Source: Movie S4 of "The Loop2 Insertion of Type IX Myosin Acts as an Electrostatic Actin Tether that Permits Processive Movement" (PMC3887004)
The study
The authors use purified proteins to ask how two domains unique to class IX myosins, an N-terminal head extension and a large loop2 insertion, affect the motor properties of the single-headed Caenorhabditis elegans myosin IX (Myo IX). They compare the intact head with heads lacking one domain or the other.

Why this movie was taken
It is the example in vitro motility assay for Myo IX headΔext, the head without its N-terminal extension. There are no cells. Biotinated motor (200 nM, made in Sf9 insect cells) is fixed to a coverslip through biotinated BSA and streptavidin, and is not itself visible. The bright lines are rabbit muscle actin filaments labelled with TRITC-phalloidin. Actin was introduced without ATP, and the assay was started by adding 2 mM ATP; whether the first frame precedes ATP is not stated. The ATP solution also contained methylcellulose. Single panel, TIRF objective, one image every 10 s; the printed clock (h:min:s) runs from about 0 to 5 min. Scale bar 10 µm.

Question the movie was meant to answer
What do actin filaments do on a surface coated with this construct in the presence of ATP?

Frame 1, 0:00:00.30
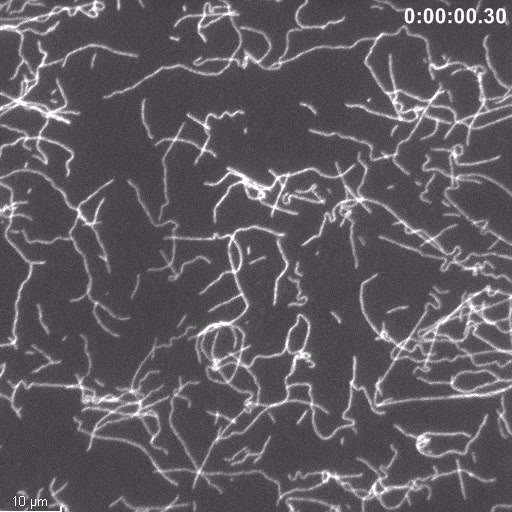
Myosin IX heads lacking their N-terminal extension are fixed to the glass here, unseen, and the labelled actin filaments report what they do. In a working assay, each head binds actin, releases its hydrolysis products as it swings its lever, then lets go when it binds new ATP. Because the heads cannot move, the filament glides instead. Class IX myosins are single-headed, yet work on other members suggests that the loop2 insertion gives an extra actin contact that keeps the head near its track. This construct retains loop2, so the test is whether the head can still move actin without the extension, and how fast and smoothly.

At this moment the surface has captured abundant actin, from pieces a few micrometres long to strands of tens of micrometres, some overlapping or bundled in brighter tangles. Many filaments are sharply kinked, wavy or looped over a micrometre or two, tighter than thermal bending would readily give phalloidin-actin, whose persistence length is around 10 µm or more. They are probably pinned at many points by bound heads. That fits rigor attachment before ATP, but motors pushing filaments against stuck points could also buckle them, and one frame cannot show which.

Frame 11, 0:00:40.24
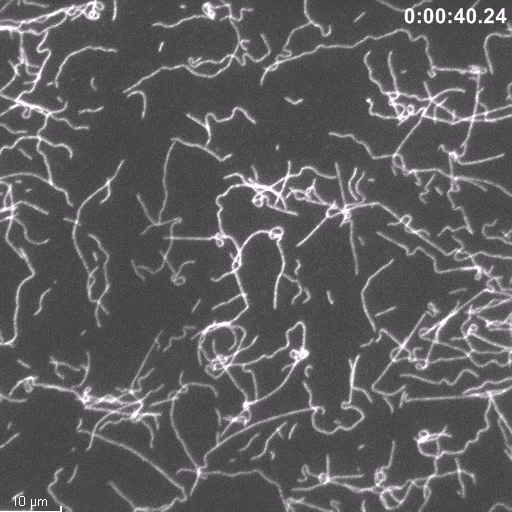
The heads are working: even without the extension, myosin IX moves actin in ATP. Several filament ends have travelled about 4 µm in 40 s, roughly 0.1 µm/s. Movement shows by the second time point and continues steadily, so ATP was probably already acting near the start. Neighbouring filaments travel in different directions, many sliding along their own contours. This argues against flow or stage drift and fits each filament's polarity setting its course.

Progress is not smooth everywhere. One filament near the centre curled its end into a tight ring within 10 s, and elsewhere tangles and hooked ends persist or form. Probably heads behind keep pushing while the front is held by a slow or inactive head, so the filament buckles. A few strands now show gaps, consistent with breakage under this load, though crossing filaments sliding apart could look the same. The earlier kinks therefore need not be purely rigor. Most actin stays on the surface, but methylcellulose helps hold it there, so retention alone does not show processivity.

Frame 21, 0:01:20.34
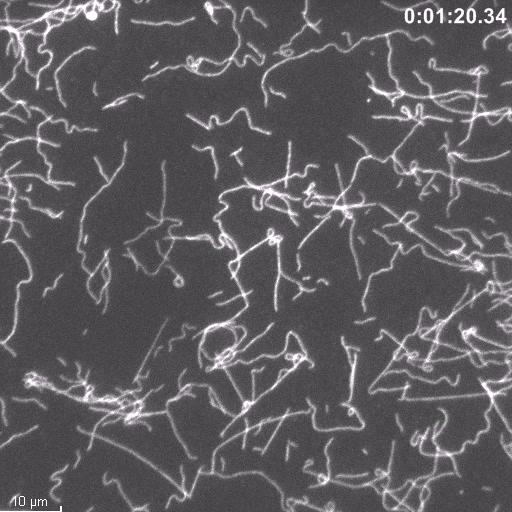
Gliding continues at roughly the same pace, about 0.1 µm/s. The trailing end of a wavy filament above the central cluster recedes about 4 µm in 40 s, advancing at each time point, so the heads show no sign of running down.

The filaments also carry uneven local forces. One smooth arc right of centre slides toward a neighbour, then becomes stepped within the last 10 s, probably because heads behind push it against a held front. Below it, a rounded loop is drawn into straight segments with sharp corners, suggesting that motors also take up slack between pinned points. Small rings persist where they were, consistent with local stuck sites.

Left of centre, an apparently single bent strand separates at its bend, and its arms slide away in opposite directions along the former contour. A broken filament should keep one polarity and send both pieces the same way, so these were more likely two filaments meeting there. At least some gaps therefore need not mean breakage.

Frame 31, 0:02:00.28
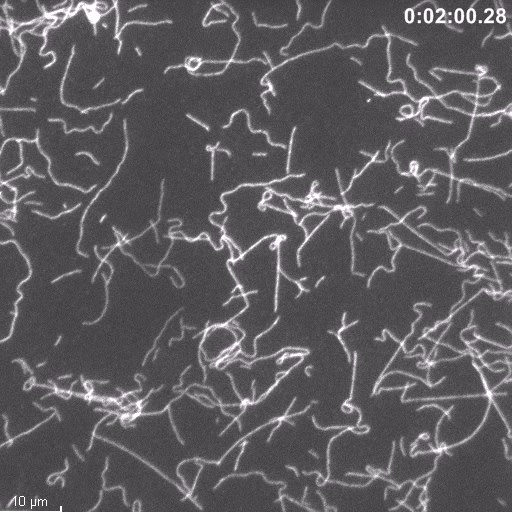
The heads still translocate actin at about 0.1 µm/s two minutes in. A long strand on the left advances about 4 µm along its own contour, so there is no sign of slowing.

Tension and compression now show side by side. At lower right, a wavy strand is drawn into a smooth arc within about 20 s, probably because heads near one end pull while another point stays held. Nearby, an angled filament's free end recedes about 3 µm while its far corner curls into a hook, as expected when heads push actin into an obstacle.

Above the central cluster, a wavy filament draws its trailing end clear of a short straight rod and glides on 3–4 µm while the rod stays still. They looked like one kinked strand, but over the first minute the same trailing end projected past the far end of the rod and slid steadily up to it. Two filaments therefore overlapped there and one left, without breakage: working heads carry one while its neighbour, within a micrometre or two, is held.

The new fork right of centre is probably overlap, not branching: a short filament glides onto a longer one, which itself slides off its former partner.

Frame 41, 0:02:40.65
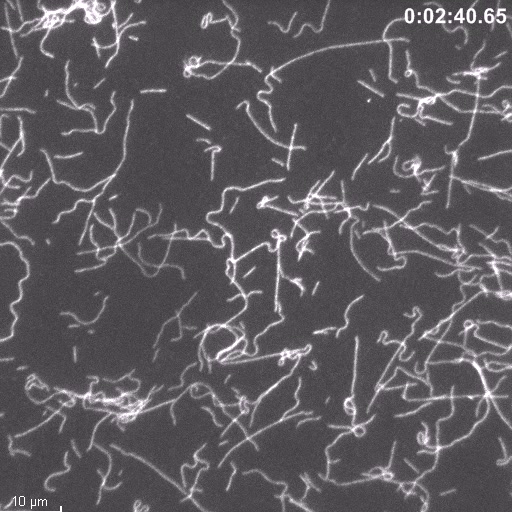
The heads keep moving actin at about 0.1 µm/s. A short filament at upper left travels about 4 µm, while ends of much longer neighbours advance about 3 µm or more, so length affects speed little. A straight rod of about 4 µm above centre barely moves, probably held by inactive or rigor-like heads, so the surface mixes working and stuck sites.

The wavy filament that slid off this rod has lost most of its waves and passes across another filament without obvious deflection. The long strand at the top also straightens into a smooth arc, probably as heads pull slack out of it. In contrast, a hooked end at lower right curls into a ring within about 20–30 s, as expected when pushing continues behind a held tip.

The fork right of centre resolves as its strands slide apart in different directions, supporting overlap over branching. Just below it, a filament's free end advances about 2.5 µm while its ring stays put, so some rings may be paths that filaments slide through rather than stuck sites.

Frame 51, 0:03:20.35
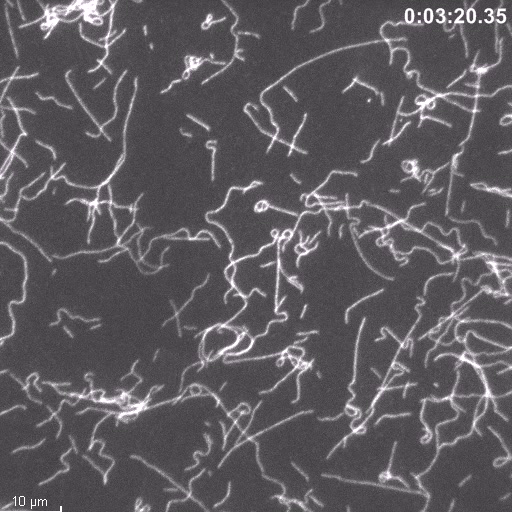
The heads still drive actin at about 0.1 µm/s more than three minutes in. At lower left a long, nearly straight filament slides about 4 µm along its own axis, and two neighbours at upper left advance about as far. The rod above centre has not left its place, so its held sites have lasted at least another 40 s.

Heads also keep taking up slack. The long strand at the top loses its remaining kinks as its lower end advances while its far end stays put, so the front is probably pulled against a held rear. The S-shaped filament right of centre glides off and smooths into an arc.

Compression continues elsewhere. Beside the central cluster, a tangled end opens into a clear ring within about 20 s, and a second ring appears next to an older one, probably where pushed actin meets resistance. At lower right, the upright filament's free end moves another 3 µm while its ring persists, though distorted, which supports sliding through a looped path.

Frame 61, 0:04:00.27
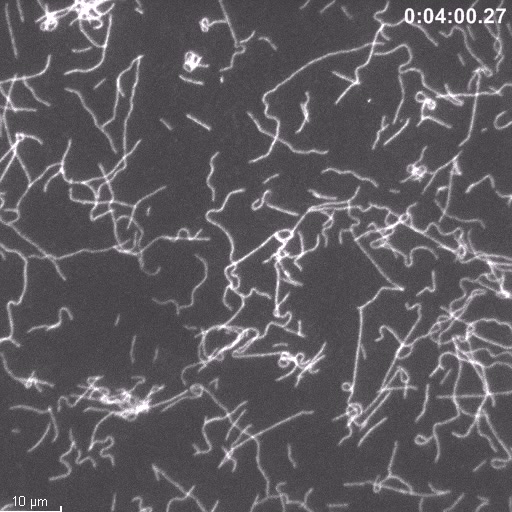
The heads still drive actin at about 0.1 µm/s at four minutes. At lower right a long, nearly horizontal filament slides about 4 µm along its axis.

Right of centre, three separate filaments glide until their ends meet, creating what looks like one zigzag strand. Sharp corners and apparent joins can therefore arise by chance encounter, which strengthens the earlier reading that apparent breaks were two filaments parting.

Held points can let go. The long strand at the top now slides as a whole: its upper end, fixed in the last interval, recedes nearly 4 µm while its lower end advances a little over 3 µm. The strand also becomes kinked again in between, so the released rear is probably pushed forward against a front that still meets resistance. Above centre, a hooked filament straightens as its lower end advances, and the ring beside the central cluster opens into a loose loop, probably because heads ahead draw out slack or a held tip is freed. The short rod nearby remains in place, so some sites hold much longer, probably through inactive heads.

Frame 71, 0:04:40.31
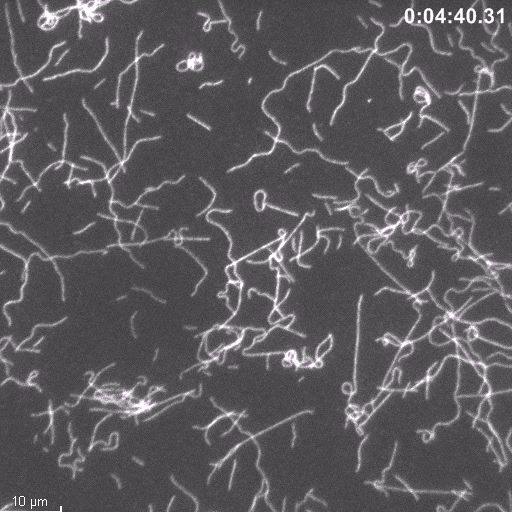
The heads still drive actin at about 0.1 µm/s near the five-minute mark: the long horizontal filament at lower right slides nearly another 4 µm, and the long strand at the top keeps gliding, its lower end advancing about 4 µm. The N-terminal extension is therefore dispensable for sustained motility, though only the intact head can show whether it alters speed.

The zigzag right of centre comes apart as its three filaments glide past their meeting points, confirming a chance encounter. Left of centre, the arms of another bent strand slide about 4 µm in opposite directions, again fitting two filaments of different polarity rather than breakage.

Load remains uneven. Beside the central cluster, the loop rounds out while its straight tail stays put, and a projecting end below folds into a new loop in the last 10–20 s, probably because heads push it against a held point. The short rod is still fixed, so inactive heads probably persist among the working ones.

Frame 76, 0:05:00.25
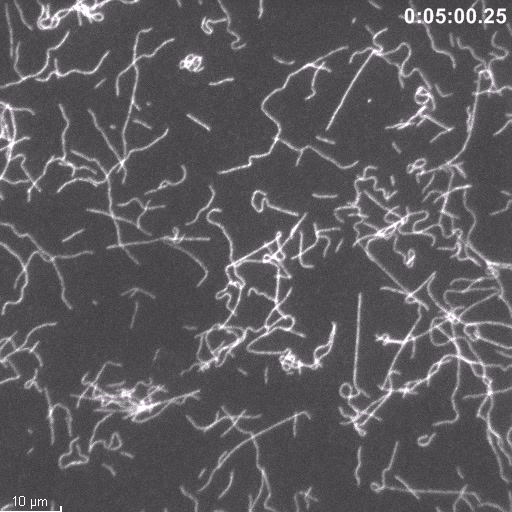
The heads still move actin at about 0.1 µm/s at five minutes: short filaments left of and above centre slide about 2 µm in 20 s, while the fixed rod between them still does not move. Motility without the N-terminal extension is thus sustained throughout, on a surface that keeps its stuck sites.

Tension pulls a kinked filament below the top junction into a straight line within 10 s, its lower end advancing about 1 µm, probably as heads draw it against a point held at the junction. In contrast, the loop recently folded below the central cluster narrows and collapses almost to a single strand, so such buckles can be short-lived. The upright filament at lower right barely advances now, so its ring may be a path that can also jam.

Left of centre, an apparently long strand parts as one portion slides away from another that stays still. At 4:40 their two ends lay side by side, overlapping, so they were two filaments and not one that broke. At lower right, a ring separates from its strand. The ring has its own free tail and stood alone at 4:10–4:20, so it had probably only come to rest against that strand.

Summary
Class IX myosin heads without their N-terminal extension, fixed to glass, hydrolyse ATP and swing while bound to actin. Because they cannot travel, the filaments glide. At 0:00 the surface already carries many kinked and looped filaments, either pinned by rigor-like heads or already buckled by working ones. By 0:40 filaments slide along their own contours in different directions at roughly 0.08–0.1 µm/s, and this pace holds through 5:00 with no visible rundown. Differing directions argue against flow and fit each filament's polarity setting its course.

Many heads act on each filament, and some points hold. Where heads push toward a held point, actin probably buckles into hooks and rings (0:40, 2:40, 4:40). Where they pull away from one, it straightens (the long top strand, 2:40–3:20; a kinked filament, 5:00). Held points can release, as that top strand does by 4:00, becoming kinked again as its rear follows. Strands also part, but the clearest cases were separate filaments that had met or overlapped (1:20, 1:30, 4:10–5:00). Visible free ends still rise by about 15–20% while total filament length falls by about a tenth, so some breakage is possible, though loosening tangles would also expose ends.

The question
On a surface of headΔext in ATP, most actin stays bound and glides continuously at about 0.08–0.1 µm/s, with frequent buckling, looping and local sticking. The movie answers this clearly: movement shows from 0:00 to 0:40 and is still present between 4:40 and 5:00. The N-terminal extension is therefore not essential for moving actin.

This movie alone does not show whether the extension changes speed or smoothness, what loop2 contributes, or which way the motor walks, since there is no intact head, loop2-deleted head or polarity mark here. In the study's companion movies of those two heads, moving filaments advance at only about half this pace, so the extension may slow gliding, but one movie of each cannot exclude differences between preparations. Nor does this movie show processivity, because many heads act together and methylcellulose limits filament escape.

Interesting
1. A rod of about 4 µm above centre occupies the same place throughout. A neighbour that overlapped it glided off by 1:30 without moving it. Inactive heads probably hold it; I am confident it is held, less so about by what. In muscle myosin assays, ATP-insensitive "dead" heads obstruct sliding, and blocking them with unlabelled actin raises the moving fraction (PMC6494787). The same treatment here would test whether the rod's sites are dead heads.

2. Near the top, a looped end (1:20) winds into a compact coil that is isolated by 4:00 and persists at 5:00. Motors may store bending energy in actin, with crowding by methylcellulose perhaps stabilising the coil. Confidence is moderate. Varying methylcellulose and washing out ATP would show what maintains it.

3. Short filaments glide at least as fast as long ones (about 0.1 µm/s below 1.5 µm, about 0.075 above 3 µm), suggesting that even short ones engage enough heads, or that each head stays attached for much of its cycle. Confidence is low, from few filaments; bending would also understate the long ones. Tracking speed against length while diluting the motor would separate these.

